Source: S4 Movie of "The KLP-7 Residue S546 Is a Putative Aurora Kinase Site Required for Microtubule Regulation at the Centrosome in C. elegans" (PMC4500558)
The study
KLP-7 belongs to the kinesin-13 family, enzymes that depolymerise microtubules. The authors study what KLP-7 does in the meiotic and mitotic spindles of early C. elegans embryos and whether Aurora kinases regulate it, using a deletion mutant, klp-7(tm2143), and GFP-tagged KLP-7 transgenes.

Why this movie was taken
It shows mitosis, apparently the first, in a klp-7(tm2143) embryo, as the counterpart of a wild-type movie and a transgene-rescue movie. The embryo expresses GFP::γ-tubulin (marks centrosomes) and mCherry::histone (marks chromosomes). It is one greyscale panel; both markers seem to be shown in the same grey, so they are not separated by colour. Spinning disk confocal. The printed clock (read as min:sec) runs from -01:20 to 01:35 over 36 frames, about 5 s apart; the event at time zero is not stated for this movie. No scale bar is printed.

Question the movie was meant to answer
How do the centrosomes and chromosomes move through mitosis in an embryo carrying the klp-7 deletion, and when?

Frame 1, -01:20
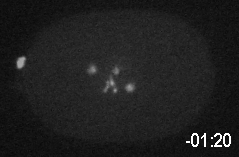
This is a C. elegans embryo, apparently a one-cell zygote, assembling its first mitotic spindle. Two centrosomes, marked by GFP::γ-tubulin, nucleate microtubules, and the chromosomes, marked by mCherry::histone, attach to them along their length because worm chromosomes are holocentric. Normally the chromosomes gather into a plate between the poles, the sister chromatids separate, and cortical dynein pulls on astral microtubules to draw the poles apart, harder toward the posterior. KLP-7 removes tubulin from microtubule ends; in other work its depletion altered microtubule dynamics and chromosome attachment, and strong depletion made the spindle break (PMC11376571). The deletion therefore tests whether the spindle holds poles and chromosomes together without normal KLP-7 activity.

The embryo is in prometaphase, judging by its scattered, condensed chromosomes. Two round centrosomes already flank them, on an axis tilted about 25° from the embryo's long axis, so a bipolar arrangement exists before the chromosomes have aligned. Most chromosomes form a branched cluster between the poles, while a smaller body lies apart to one side. That body is probably unaligned chromatin, though the shared grey cannot exclude extra γ-tubulin. The compact, bright body at one end is probably a polar body left from meiosis, which would make that end the likely anterior.

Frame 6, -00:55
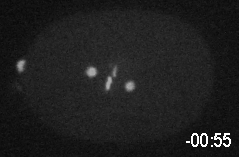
The chromosomes have congressed into a metaphase-like plate, so the embryo is passing from prometaphase to metaphase despite the klp-7 deletion. Within about 25 s the branched cluster has narrowed into a bar midway between the centrosomes. The smaller body has also flattened and now lies nearly in line with it, roughly across the spindle axis. This supports unaligned chromatin over extra γ-tubulin. The plate is not yet continuous: a gap and slight offset separate its two parts, perhaps from chromosomes lying out of focus, incomplete alignment, or parental sets not fully merged.

Microtubules from both poles are probably pushing and pulling the holocentric chromosomes into balance. The centrosomes keep nearly the same spacing, suggesting that outward pulling and the spindle's resistance are balanced, while the axis turns only a few degrees toward the embryo's long axis. Their sudden brightening within 5 s is more likely focus than γ-tubulin recruitment.

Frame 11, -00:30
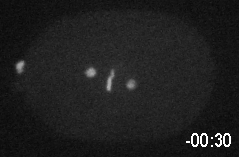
The embryo completes congression and holds a metaphase plate, so the remaining chromosomes can still align under the klp-7 mutation. The two chromatin pieces join into one bar within about 5 s. A small projection at one end, leaning toward the likely posterior pole, folds into line by about -00:40. Joining this quickly suggests that the earlier gap was late alignment or chromosomes out of focus rather than a lasting failure to merge parental sets.

The plate now lies midway between the centrosomes and nearly perpendicular to the spindle axis, as expected if holocentric chromosomes are attached to both poles under balanced forces. A slight kink remains, and histone signal alone cannot show whether every attachment is correct. The poles separate by only a few percent while the axis turns about 4° closer to the embryo's long axis, probably through astral microtubules pulled at the cortex. No sister separation is visible, so anaphase has not begun. The posterior centrosome's dimming is probably a focus change.

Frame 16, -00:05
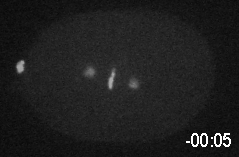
The embryo stays in metaphase, but its poles are slowly moving apart before the sister chromatids visibly separate. The centrosomes gain about 8% in spacing over 25 s, fairly steadily, with the posterior one shifting further than the anterior. That fits cortical dynein pulling harder toward the posterior while the spindle still resists, although slight yielding of the spindle itself could contribute.

The chromosomes remain a single narrow plate near the midpoint between the poles, and the earlier kink has largely straightened. Attachments to both poles therefore seem well enough balanced to keep the plate centred as the spindle lengthens, even with the klp-7 deletion. The axis turns only about 2° more, too little to interpret with confidence.

Both γ-tubulin signals gradually become dimmer and more diffuse while the plate stays sharp. The centrosomes are probably leaving the focal plane; loosening of the pericentriolar material is possible, but cannot be separated from focus here.

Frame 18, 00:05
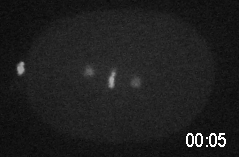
The embryo is probably at the threshold of anaphase, with its poles still moving apart and no sister chromatids visibly separated. The centrosomes gain about 6% in spacing over 10 s, compared with 8% over the previous 25 s, so elongation may be speeding up, although their blurred γ-tubulin signals make the rate approximate. The posterior centrosome again makes most of the movement, consistent with stronger cortical pulling on that side.

The chromosomes stay in one plate near the midpoint between the poles. Its brighter part looks slightly broader by 00:05, which could be the first loosening of sister chromatids as separase cuts cohesin, but a small tilt or focus change would look the same. Without two distinct chromatin masses, the spindle could still be lengthening under load, or anaphase could have begun below the resolution here. Time zero may mark anaphase onset, but these frames do not establish it.

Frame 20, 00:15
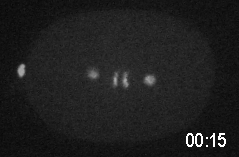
The embryo has entered anaphase, with sister chromatids releasing along the whole plate. The plate resolves into two closely spaced, incompletely separated sets by 00:10 and two clear parallel bars by 00:15. Separase has presumably cut the cohesin, so visible separation begins between 00:05 and 00:10, the same clock interval as in the study's wild-type movie. No bridge or lagging chromosome is evident in this plane, so the klp-7 deletion does not prevent a clean initial split here.

The poles gain about 19% in spacing over 10 s, more than twice the 8% gained by the wild-type embryo over the same clock interval. The spindle is therefore already resisting outward pull less well, or being pulled harder, than normal. Each chromatid set stays almost the same distance from its own pole, so pole separation accounts for nearly all of the gap between sisters. In the wild-type movie about half of this first gap comes from chromatids moving poleward. That difference fits a report that KLP-7 drives poleward movement in zygotes (PMC12621997).

The posterior centrosome does most of the outward travelling, while the anterior one follows a shorter distance in the same direction. The whole spindle thus shifts posteriorly, probably under stronger posterior cortical dynein pulling. The brighter γ-tubulin signal probably reflects centrosomes returning to focus.

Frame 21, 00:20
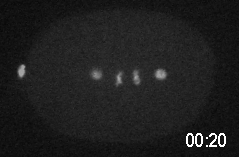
The embryo's spindle is probably giving way between the sister chromatids: the poles jump apart by about 13% in 5 s, the fastest step yet. If the embryo is 50 µm long, that is roughly 0.4 µm/s. In the study's wild-type and KLP-7-rescued embryos the poles typically separate at about 0.1 µm/s in anaphase, and no 5 s step exceeds about 0.2 µm/s on the same assumption. The gap between the sister sets widens by nearly the same amount as the gap between the poles, and each set stays almost equally far from its own centrosome. The weak place is therefore probably the central spindle between the two sets rather than the links from chromatids to poles.

This matches the spindle-break phenotype named for this mutant in the rescue movie's caption. In other zygotes, cutting the central spindle or depleting its bundler SPD-1 also makes the poles separate faster (PMC12621997). Stronger cortical pulling could add to it, and since microtubules are unlabelled the break itself is inferred.

The posterior centrosome travels over three times as far as the anterior one, which still follows in the same direction, so the two halves may not be wholly uncoupled. The posterior centrosome also moves sideways. Both chromatid sets lie to one side of the pole-to-pole line and look bent, perhaps from uneven pulling or drag. No chromatin bridge is visible in this plane.

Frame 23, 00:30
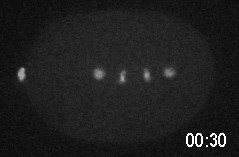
The embryo continues anaphase B, but the burst of spindle elongation has passed. The poles gain about 5% in spacing by 00:25 and another 4% by 00:30, against 13% in the preceding 5 s. If the embryo is 50 µm long, this is roughly 0.16 µm/s, still somewhat faster than the wild-type embryo over the same clock interval (about 0.06–0.1 µm/s). A short burst is what sudden loss of resistance would give: the poles spring apart, then slow as viscous drag and changed cortical pull set a new pace. So its brevity does not argue against a klp-7 effect.

The sister sets separate by at least as much as the poles, so they are still carried mainly by their centrosomes. They are now about 6.5 µm apart, against about 4 µm in the wild-type embryo, scaling both to 50 µm. The posterior centrosome travels about three times as far as the anterior one, and both move posteriorly, putting the spindle clearly off-centre, as an unequal division requires. The posterior centrosome swings sideways by 00:25 and then barely returns, too little to establish rocking.

Both chromatid sets move closer to the pole-to-pole line, perhaps as drag falls with speed. No chromatin bridge is visible in this plane.

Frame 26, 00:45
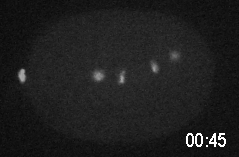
The embryo continues anaphase B at a steady pace while the posterior half of its spindle swings sharply sideways. The poles gain roughly 4% in spacing every 5 s, about 0.16 µm/s if the embryo is 50 µm long. The posterior centrosome barely moves sideways until 00:35, then veers toward one side of the cortex, tilting the pole-to-pole axis about 15° by 00:45. Cortical dynein is probably winning a local tug-of-war on that side. Wild-type spindles also rock in anaphase, so this is not evidence of a klp-7 defect, and a return swing is still needed to establish rocking.

The anterior centrosome stays nearly still and no longer follows posteriorly, suggesting better-balanced forces there or weaker coupling between the halves. The posterior chromatids trail their swinging pole and tilt with it, leaving the spindle bent, perhaps through drag and a flexible midzone. Each set still keeps its distance from its own pole. The posterior γ-tubulin signal's dimming probably reflects movement out of focus.

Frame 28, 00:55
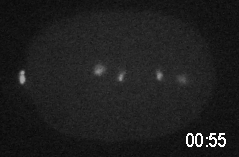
The embryo's spindle is now clearly rocking: the posterior pole makes the return swing that was missing earlier. The posterior centrosome stays far to one side until 00:50, then crosses back to about the embryo's midline by 00:55, roughly 6 µm in 5 s if the embryo is 50 µm long. The anterior centrosome moves a shorter way in the opposite direction, so the pole-to-pole axis turns about 20°. Cortical dynein pulling on opposite sides probably takes turns dominating, as astral microtubules lose and regain contact. Wild-type spindles rock too, and one swing cannot show whether the klp-7 deletion changes its size or speed.

Elongation appears to slow, with the poles gaining about 4% by 00:50 but only about 2% by 00:55, though the blurred posterior signal limits precision. The sister sets still separate and keep nearly constant distances from their poles. The posterior set follows its pole back toward the midline, straightening the spindle. The posterior γ-tubulin signal is more diffuse, probably from focus, although pericentriolar material could be starting to disperse.

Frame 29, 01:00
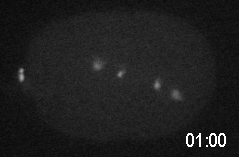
The embryo's spindle swings past the midline to the opposite side, so the posterior pole has now completed a full side-to-side rock. The posterior centrosome moves about 4.5 µm in 5 s, if the embryo is 50 µm long, and the pole-to-pole axis turns another 14° or so. The cortex on this side probably now holds more engaged dynein than the side it left. The anterior centrosome moves about 1.4 µm the other way while the embryo's outline stays in place, so the spindle pivots inside the cell. The polar body shifts slightly the same way as the anterior pole, perhaps dragged with the anterior surface.

Spindle elongation stops over this interval: pole spacing is unchanged and the sister sets get no farther apart. The posterior centrosome also moves slightly anteriorly, as expected for a spindle of nearly fixed length pivoting. Its chromatids follow but lag, bending the posterior half again.

The posterior γ-tubulin signal recovers some brightness, favouring focus over dispersal for its earlier dimming. No chromatin bridge or cleavage furrow is visible.

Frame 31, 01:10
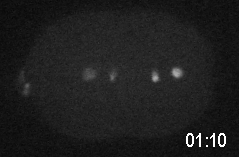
The embryo swings its spindle back again, so rocking now includes a second reversal. The posterior pole lingers near its side position through 01:05, when the axis turns only about 2°, then returns nearly to the midline by 01:10. That is about 5 µm in 5 s, if the embryo is 50 µm long, while the anterior pole moves the other way and the axis turns about 20°. Dynein on the opposite cortex has probably regained the advantage. The posterior chromatids again trail their pole.

Spindle elongation also resumes: poles gain about 5% over 10 s and the sister sets separate with them, so the earlier stop was a pause or an effect of spindle tilt. The anterior centrosome now does most of the outward travelling, and the embryo's outline stays put, suggesting stronger net anterior pull.

The anterior γ-tubulin and its chromatids dim together, favouring focus over centrosome dispersal. At the anterior margin the first polar body fades while a second one appears beside it; both are in view at 01:05. The anterior contents are probably turning or tilting through the focal plane. Neither a chromatin bridge nor a clear furrow is visible.

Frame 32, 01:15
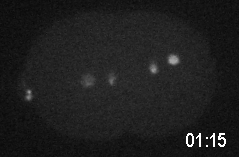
The embryo carries its spindle on through the midline to the side first visited around 00:45–00:50, so the posterior pole has completed roughly one full back-and-forth cycle in about 25 s. Dynein on that flank probably dominates again. The posterior centrosome moves about 3.6 µm in 5 s, if the embryo is 50 µm long, and the axis turns about 13°. The anterior centrosome moves about half as far, the opposite way. The polar body that recently came into view shifts with it although the embryo's outline does not move, so the anterior surface and contents may be turning together.

Elongation pauses again: pole spacing, the gap between sister sets and each set's distance from its pole all stay nearly constant, so the spindle mostly pivots. The posterior chromatids follow their pole but fall further from the pole-to-pole line, consistent with drag on a flexible spindle.

Cytokinesis is probably starting. An indentation nearly 2 µm deep now notches the flank opposite the swinging pole, over the spindle midzone, while the other flank is still smooth. The contractile ring therefore seems to ingress first on one side.

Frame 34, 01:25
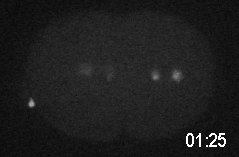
The embryo reverses its spindle rock again while cytokinesis advances and anaphase B slows. The posterior pole lingers near its side position until 01:20, when the axis has turned only about 3°, then swings back to the midline by 01:25. It moves about 3.5 µm in 5 s, if the embryo is 50 µm long, and the axis turns about 14° more. The anterior pole moves the opposite way within a stationary embryo outline, so the spindle pivots. Its posterior half straightens. The polar body slides on around the anterior margin, away from the anterior pole's swing, so it does not simply follow the spindle.

Pole spacing grows by about 3% and the gap between sister sets by about 5% over 10 s, while chromatids keep nearly the same distance from their poles.

The first indentation deepens to almost 3 µm, and a shallower one now faces it across the midzone, so the furrow is closing unevenly around the cell. Midzone and astral microtubules probably direct RhoA-driven actomyosin contraction there. The anterior γ-tubulin and histone signals fade together, favouring focus, whereas the posterior centrosome looks dimmer and more uneven, perhaps from focus or early loosening of pericentriolar material.

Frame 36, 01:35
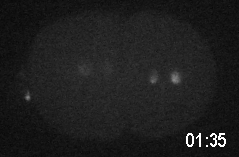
The embryo is in late anaphase or telophase with cytokinesis under way: two facing indentations notch the outline, one still deeper than the other. They lie slightly posterior of the embryo's middle, between the separated sister sets, as expected if midzone and astral microtubules position the RhoA-activated actomyosin ring for an unequal division. A furrow thus forms even though the central spindle probably failed earlier.

Rocking is weakening. The posterior pole overshoots the midline by 01:30, then partly returns, moving about 1.4 µm and then 0.7 µm if the embryo is 50 µm long; the axis turns only about 5° and back 4°. Cortical dynein pulling is probably declining or better balanced. Pole spacing changes by only about 2%, so elongation has nearly ended.

The posterior γ-tubulin remains bright but lumpy. Centrosomes in the wild-type and rescued embryos also become hollow or lobed in anaphase, so this is probably normal loosening of pericentriolar material. The anterior chromatids have almost faded from view, probably through focus, so decondensation cannot be judged. No bridge is visible. In this embryo, the klp-7 deletion did not prevent alignment, chromatid separation or furrow onset. Beside the wild-type movie, the clear differences are the abrupt pole separation at 00:10–00:20 and the wider gap between sisters that follows it.

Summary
This C. elegans embryo, probably a zygote in first mitosis, builds a bipolar spindle whose holocentric chromosomes attach to microtubules from two γ-tubulin-marked centrosomes. Congression joins scattered prometaphase chromosomes (-01:20) into one plate by about -00:30. The poles then creep apart, about as in wild type, before visible chromatid separation begins between 00:05 and 00:10, presumably after separase cuts cohesin.

The spindle then probably gives way between the sister sets: the poles spring apart, fastest at 00:15–00:20, and then slow. Pole spacing rises from about 13 µm at 00:05 to 19 µm at 00:30 and 23 µm at 01:10, if the embryo is 50 µm long. Early on, the posterior pole travels furthest and carries the spindle off-centre, as expected from stronger posterior dynein pulling. From about 00:40 the posterior pole rocks from side to side. A furrow notches one flank by 01:15 and the other by about 01:20–01:25, and rocking fades by 01:35. Microtubules, dynein and myosin are unlabelled, so the forces and the break are inferred.

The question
The movie answers this clearly for one embryo, from prometaphase to furrow onset. The chromosomes align (-01:20 to -00:30), stay in one plate until 00:05, and split into two clear sets by 00:15 with no visible bridge. The centrosomes separate slowly before the split, fastest at 00:10–00:20, and more slowly and unevenly afterwards. The chromatids travel with their poles, which shift posteriorly by 00:30 and then rock until about 01:35.

Beside the study's wild-type and KLP-7-rescue movies, what stands out is the abrupt pole separation, absent from both. It fits the spindle-break phenotype named in the rescue movie's caption. By 01:10 the sister sets are about 11 µm apart, against about 6 µm in wild type and also about 6 µm in the rescued embryo 70 s after its clock zero, scaling each embryo to 50 µm. Sisters first separate in the same clock interval as in wild type, and the posterior poles of all three embryos rock. With one embryo per genotype, variation between embryos is unknown, and a single plane could hide lagging chromosomes. Earlier centrosome separation and the end of cytokinesis fall outside the movie.

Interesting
1. The poles separate in a brief burst, roughly 0.4 µm/s at 00:15–00:20, against typically about 0.1 µm/s and no 5 s step above about 0.2 µm/s in the wild-type and rescued embryos. I am confident of the burst and fairly confident of a klp-7 effect, since strong KLP-7 depletion is reported to break spindles (PMC11376571). Whether the central spindle is weak or cortical pull is strong remains open. Imaging midzone microtubules, and depleting GPR-1/2 to lower the pull, would separate them.

2. Each chromatid set stays about 6 µm from its pole from 00:05 to 01:10. Moving poleward adds at most about 0.5 µm to the gap between sisters by 00:30, against about 1.5 µm in wild type and 1 µm in the rescued embryo early in anaphase. A recent preprint reports that KLP-7 drives this poleward movement (PMC12621997), so its near absence may be a second effect of the deletion. The differences are close to the measuring limit, so I hold this loosely. Kinetochore tracking in many embryos would test it.

3. At 01:00–01:15 one polar body fades while a second appears beside it and slides several micrometres around the anterior margin. The embryo's outline stays still and the anterior centrosome and chromatids fade too. The zygote may be turning inside its shell, since cortex and probably spindle rotation occur during this division (PMC6803361), or its contents may simply be tilting. I am sure of the exchange but not its cause. Three-dimensional tracking of cortical myosin and yolk granules would tell.

